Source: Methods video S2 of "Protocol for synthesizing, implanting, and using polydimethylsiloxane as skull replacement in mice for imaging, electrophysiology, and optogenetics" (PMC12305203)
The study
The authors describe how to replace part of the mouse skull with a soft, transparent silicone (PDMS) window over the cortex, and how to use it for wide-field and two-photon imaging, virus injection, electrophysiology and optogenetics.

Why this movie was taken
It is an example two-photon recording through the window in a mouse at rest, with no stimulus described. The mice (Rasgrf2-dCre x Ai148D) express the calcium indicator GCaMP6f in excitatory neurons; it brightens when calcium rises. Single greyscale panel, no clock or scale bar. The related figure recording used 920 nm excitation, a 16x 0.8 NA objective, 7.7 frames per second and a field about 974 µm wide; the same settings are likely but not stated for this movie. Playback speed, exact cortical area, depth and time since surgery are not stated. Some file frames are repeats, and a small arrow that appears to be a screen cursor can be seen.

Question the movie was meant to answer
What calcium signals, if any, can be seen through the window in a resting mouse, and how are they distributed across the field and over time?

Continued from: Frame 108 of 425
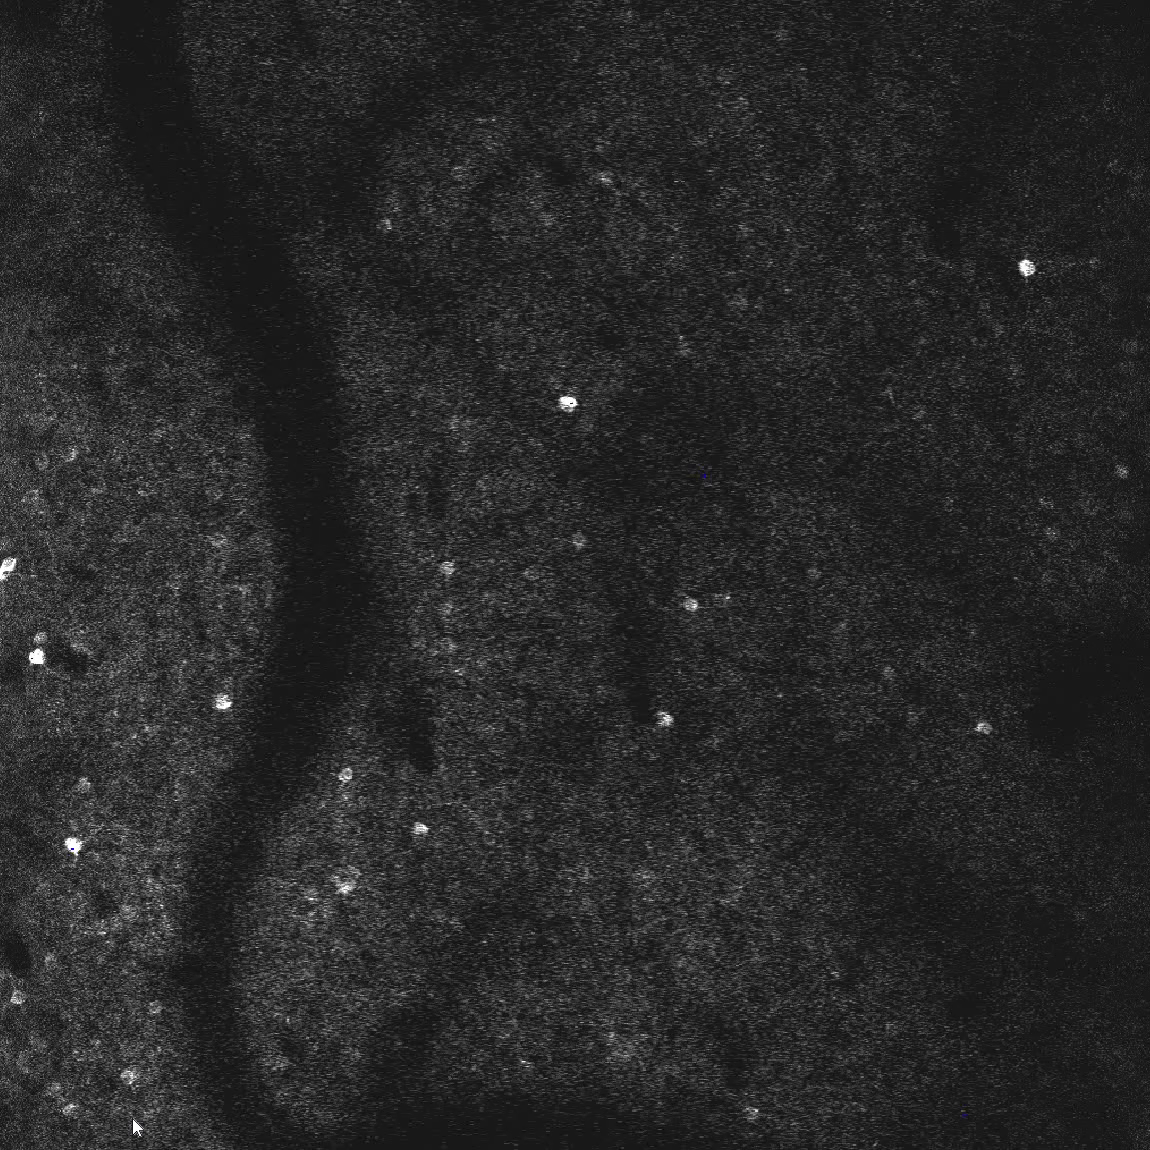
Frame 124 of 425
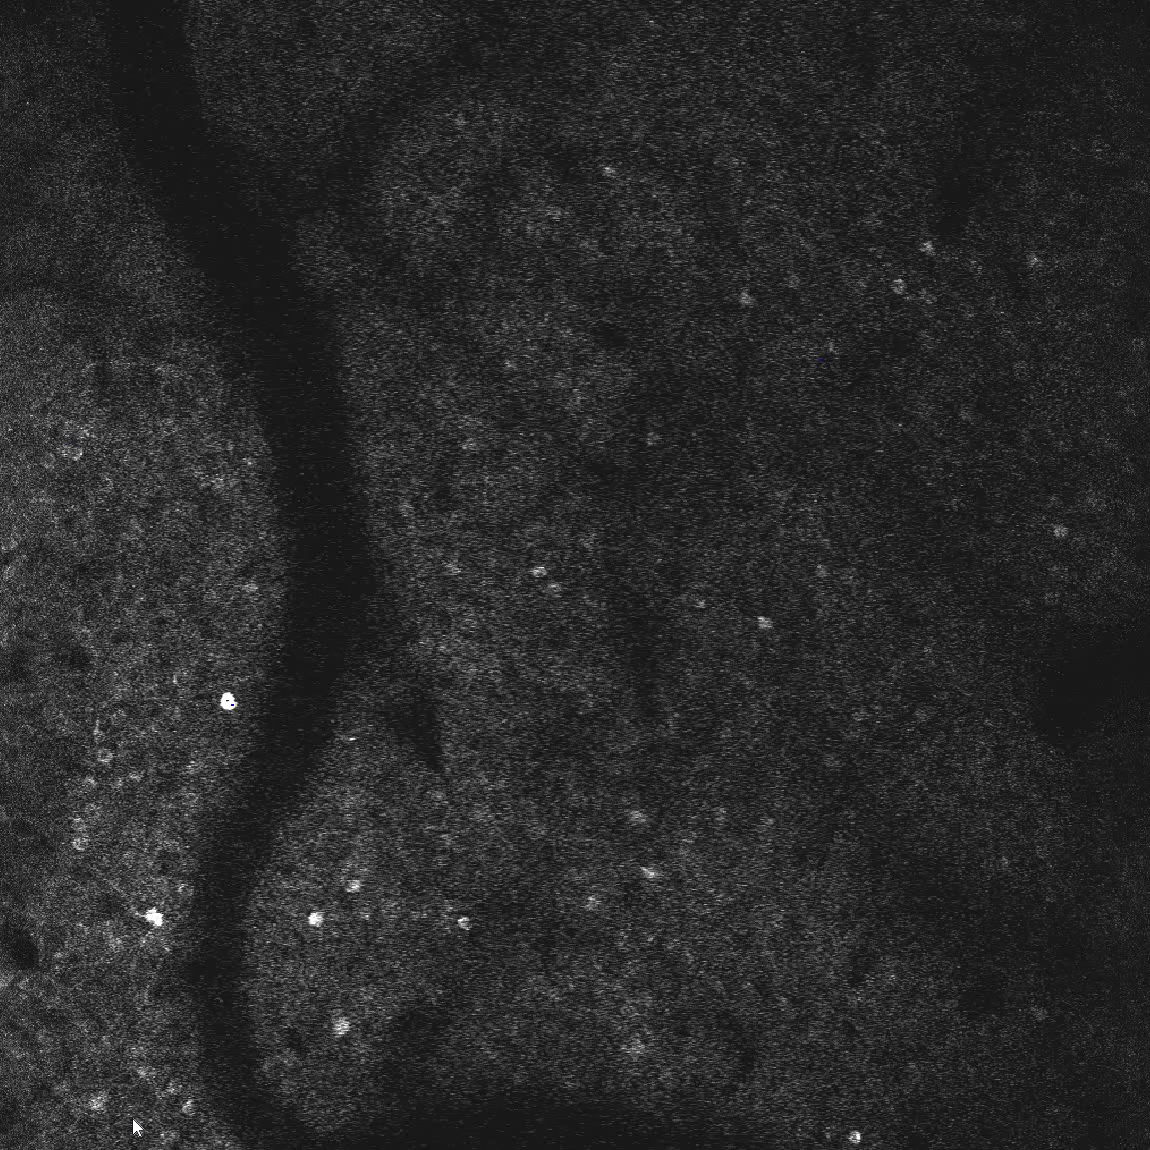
The cortex makes one more excursion in depth and then settles nearer its resting plane, so the firing of individual pyramidal cells becomes easier to read again. Early on, nearly all the bright somata are lost for one distinct frame, including the one bordering the large vessel, and they come back in the next. Calcium clearance and reloading would not do this in so many cells together. Over the following frames the vessels drift back to their former outlines.

Once the tissue is steady, the soma bordering the large vessel stays bright until its signal clips, consistent with repeated spiking that keeps calcium high. Neighbours keep separate schedules. Across the vessel, one soma stays bright, while the cell beside it brightens later and fades sooner. Near the lower vessel, another cell flares briefly yet remains faintly visible afterwards, which favours a calcium transient over loss of focus. At the end, a soma on the brighter side lights up along with short processes, probably proximal dendrites.

Activity stays sparse, with no clear field-wide event.

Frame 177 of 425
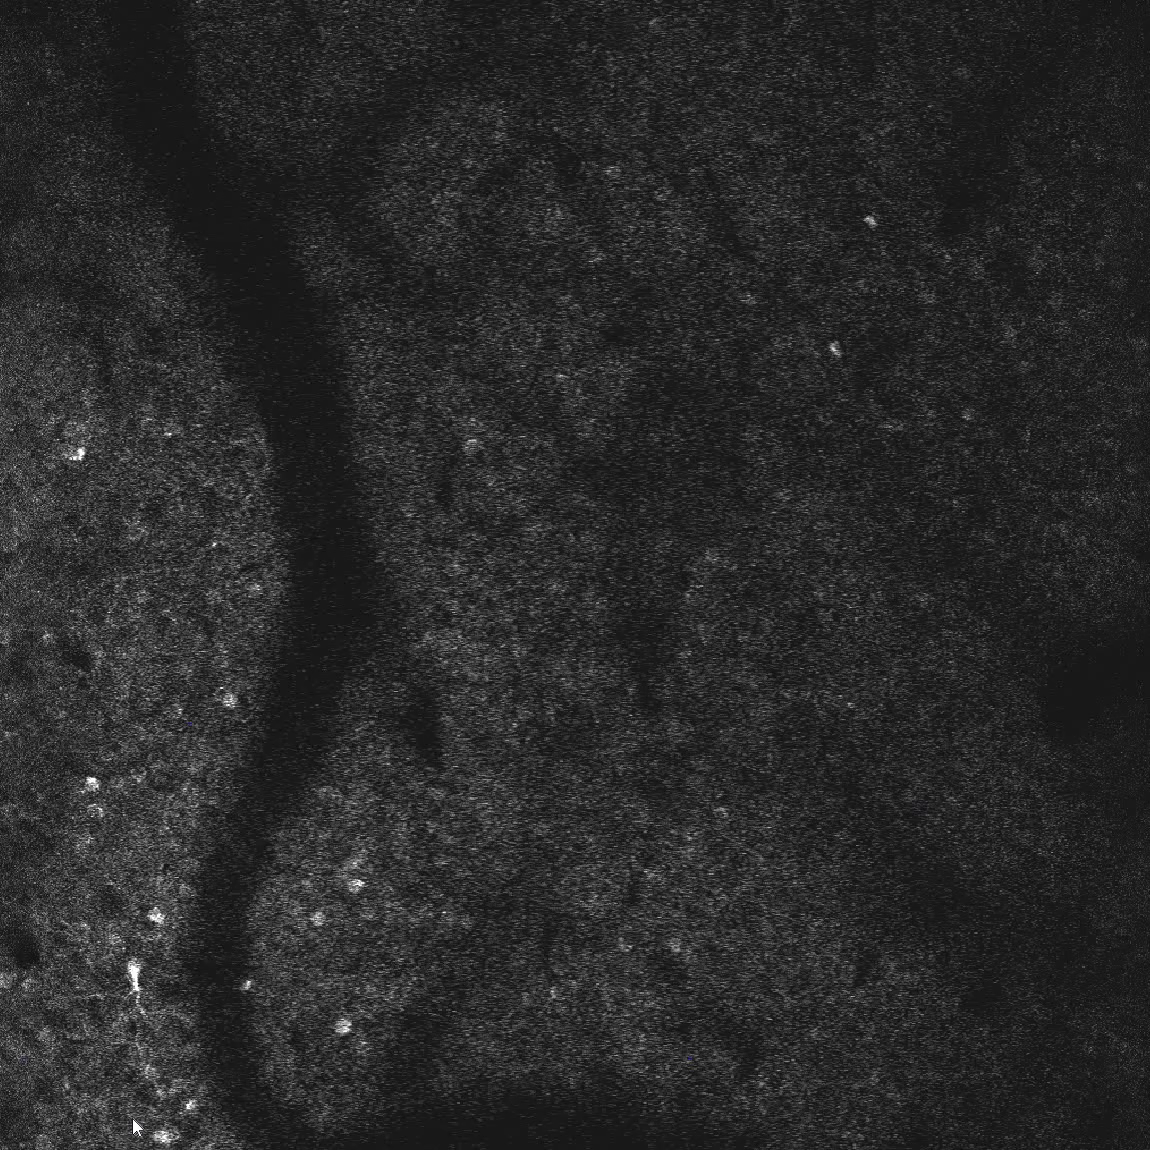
With the tissue steadier, pyramidal cells now complete whole calcium transients, and activity passes from one small set of neurons to another. The clipped soma bordering the large vessel and its neighbour across the vessel both fall to a dim level yet stay visible in place. Later each flares once more, the neighbour slightly first, and fades again. This supports bursts that ended, followed by calcium clearance, rather than cells leaving focus. On the brighter side, an adjacent pair lights up together, but one fades while the other stays bright for much longer, then brightens modestly again at the end.

The elongated cell near the lower vessel rises moderately, almost fades out, then flares with forked processes, sinks part way, and flares now with the same forks. These are probably dendrites loaded with calcium, since back-propagating spikes are known to open dendritic channels in pyramidal cells. The tissue drifts sideways by only a small fraction of a soma's width, so a depth shift is an unlikely cause of either flare.

Scattered neurons on the dimmer side flash at different moments, so spontaneous activity remains sparse and staggered, with no field-wide event evident.

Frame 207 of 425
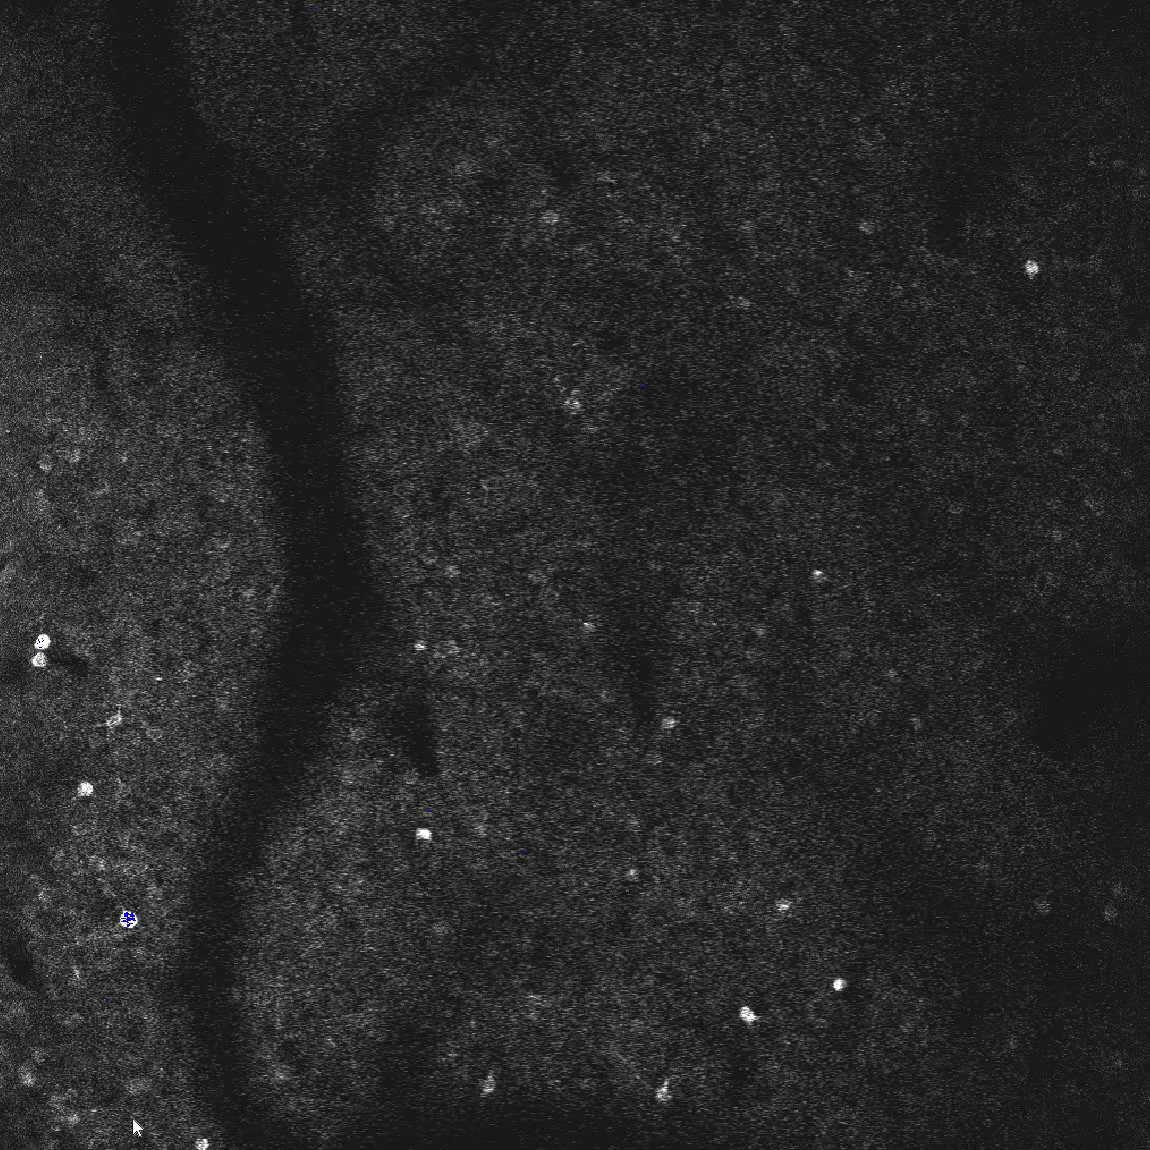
Pyramidal cells keep up their staggered firing while the tissue is steady, then the cortex shifts in depth again. The elongated cell near the lower vessel quickly dims to a faint process that stays in place, supporting a brief calcium transient. The soma bordering the large vessel brightens again and stays high, consistent with a second bout of spiking. Across the vessel, one of two neighbours brightens and fades before the other climbs until its signal saturates, strengthening the case for separate spike schedules.

Over the last few distinct frames these cells drop out in turn, not at one stroke: the soma bordering the vessel goes first and the saturated neighbour last. The small vessels change cross-section and the large vessel shifts only slightly, so depth change accounts for the losses better than calcium clearance.

The bright pair flanking the small vessel lights up just before the tissue visibly slides, so part of its signal is probably firing. A soma near the lower vessel becomes saturated in the current frame, where a bright soma also stood in the earlier excursion, so the tissue is probably revisiting a similar depth. Renewed body movement could drive both, but this turnover is not a synchronous calcium event.

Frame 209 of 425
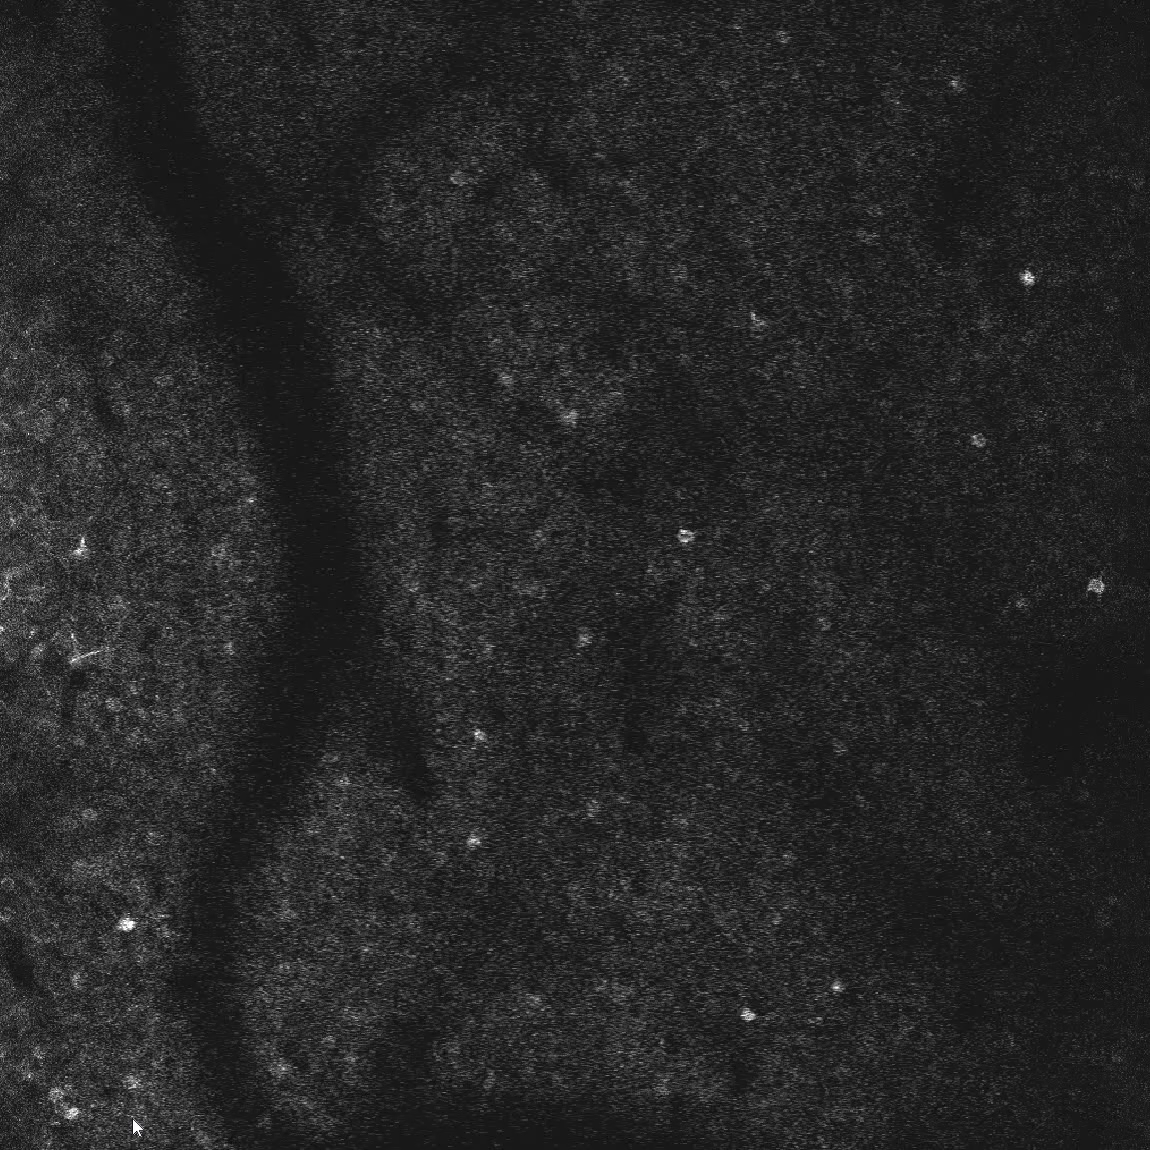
The cortex is still moving through the imaging plane, so the changing set of bright pyramidal cells again mostly reflects depth, not new firing. The pair beside the small vessel disappears, and a thin, branched process, probably a dendrite, now lies there, while the vessel itself is cut in a different cross-section. Dimmer somata appear elsewhere, some with dark nuclei, but none can be counted as newly active.

The exchange is incomplete. The saturated soma stays in place but loses its saturation, probably because the plane now cuts it off-centre, though GCaMP6f decay may contribute. Two cells far across the large vessel also persist almost without moving sideways, one of them dimmer, whereas a cell near the far edge shifts by most of a soma's width. That unevenness fits tissue tilt or deformation, or movement during the line-by-line scan. No population-wide calcium event can be inferred here.

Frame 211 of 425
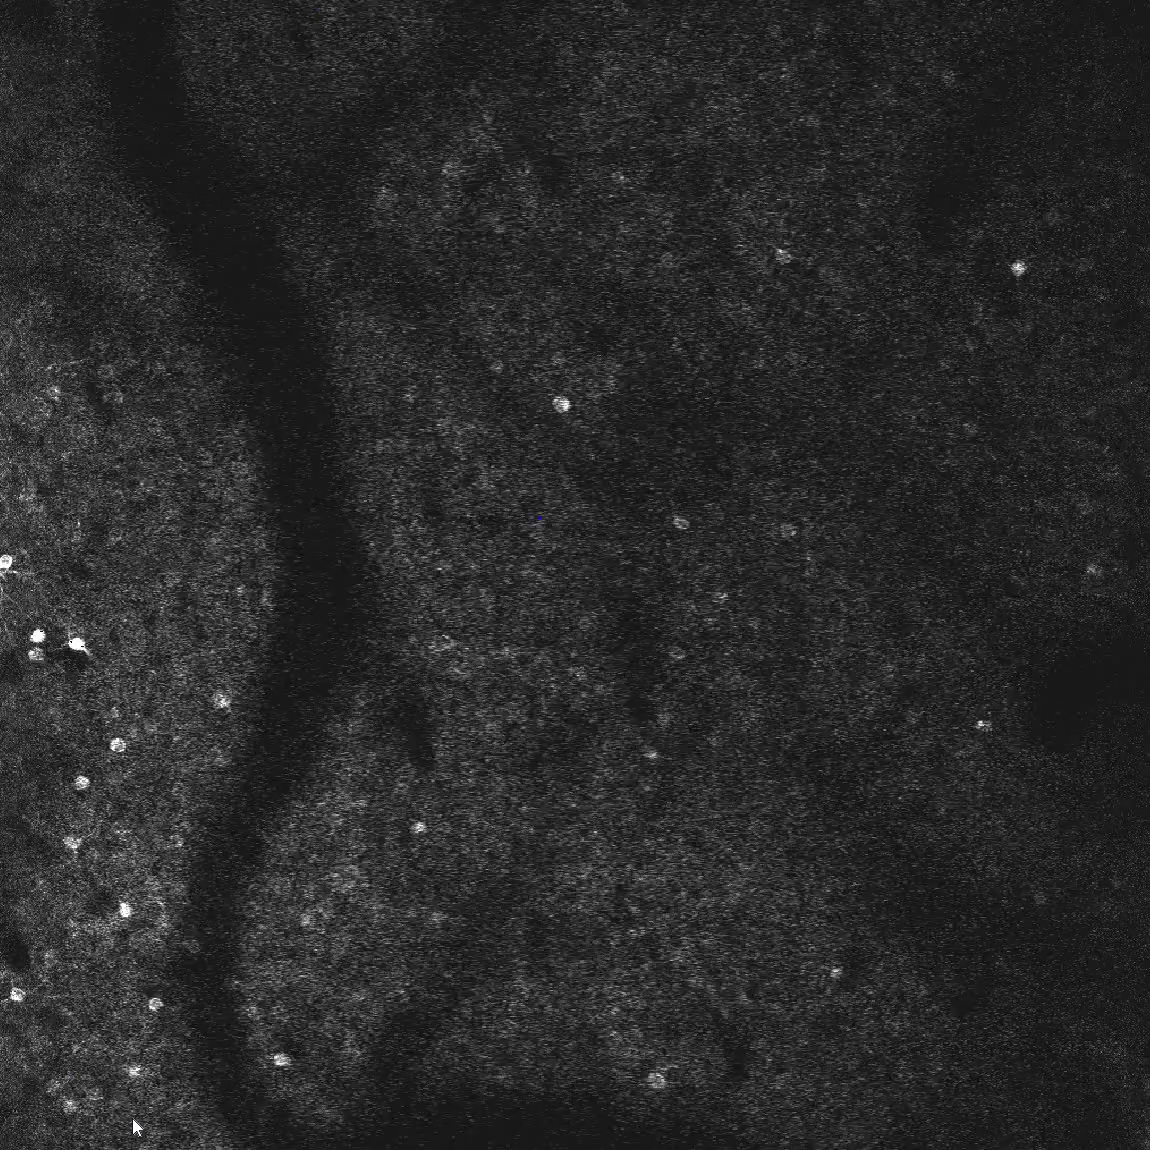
The cortex springs back most of the way toward the depth it had when this excursion began, and a saturated soma now sits where a dendrite lay. The thin, branched process beside the small vessel is replaced, after allowing for a tissue shift of about half a soma's width, by a saturated soma with short processes. That strengthens the dendrite reading. The soma may already have been loaded with calcium and lain just outside the plane. However, it was not visible when the tissue was last near this depth, so it may instead have fired in between, lighting its dendrite first in the view and then its body.

The bright pair flanking the small vessel returns close by, and several ring-like somata come into view between it and the lower large vessel. Because so many change together while other cells dim or vanish, refocusing explains this better than synchronous firing. A few cells shift with the tissue yet stay visible, including the bright one near the lower large vessel. Across that vessel, one dim soma becomes brighter and rounder, probably by coming into better focus, though a calcium rise could contribute.

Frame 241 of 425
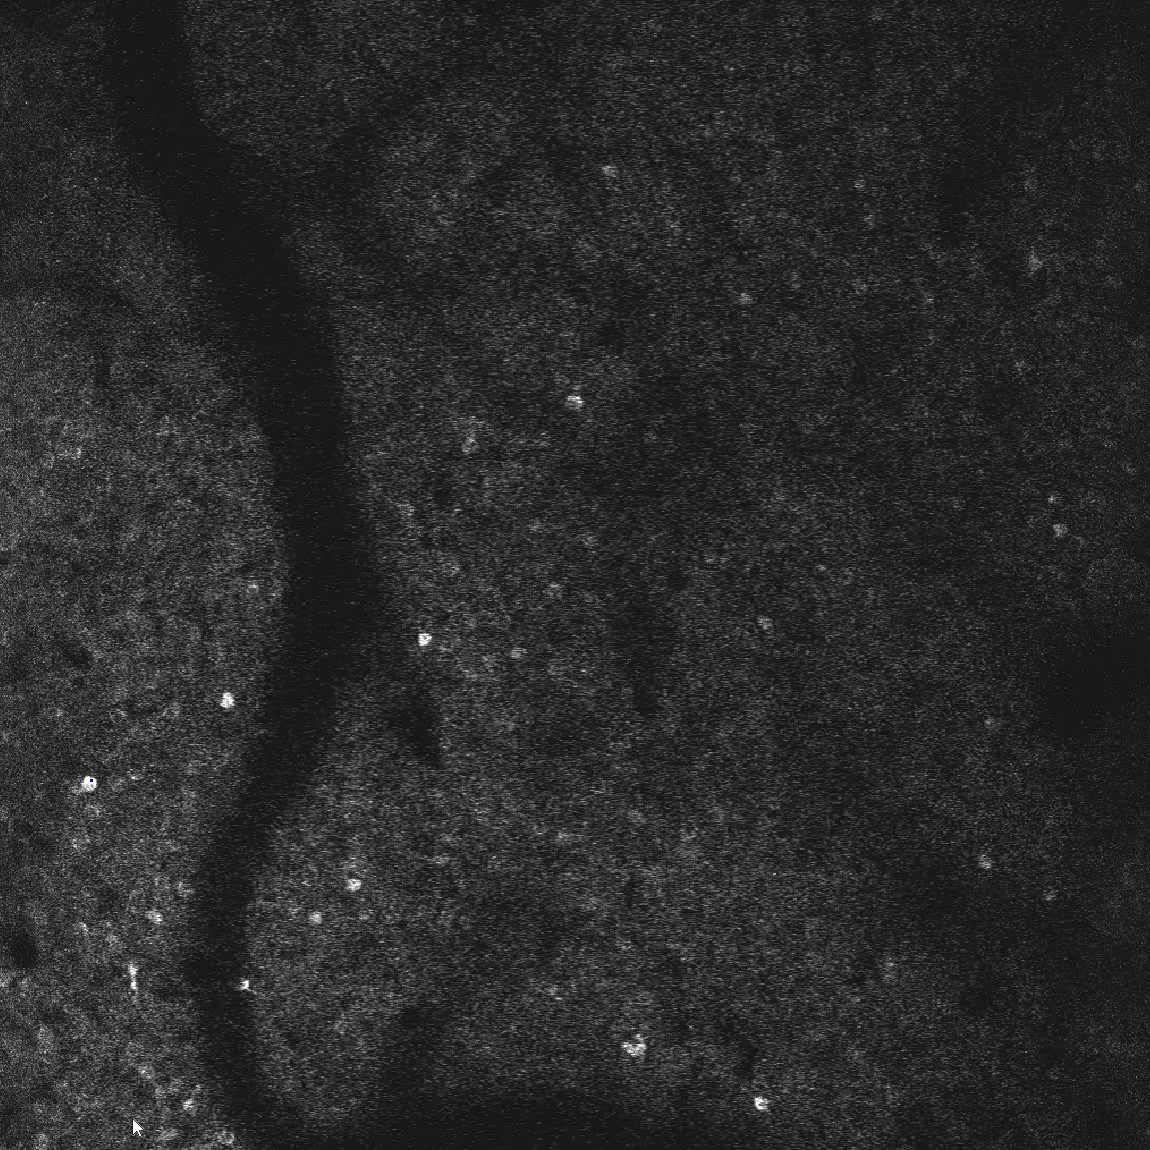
The cortex settles back near the earlier plane, and staggered pyramidal firing becomes readable again. The cells beside the small vessel and many far-side somata are lost over the first part of the interval, so depth change probably still contributes there. Afterwards the vessels hold their outlines while individual cells switch on and off. The soma bordering the large vessel is bright almost throughout, probably from repeated spiking, and declines only modestly.

Across the vessel, one neighbour is already saturated when the second joins it, then both fade to dim somata still in place, consistent with calcium clearance. Their overlap shows that the alternation noted earlier is not a fixed rule: separate schedules, or partly shared input, fit better than mutual exclusion.

On the brighter side, one soma flares twice before dimming, and a cell above it, nearly invisible beforehand, saturates later. By the end, other somata brighten beside the vessels and near the lower border, while a neighbour fades. Activity remains sparse and staggered, without a field-wide event.

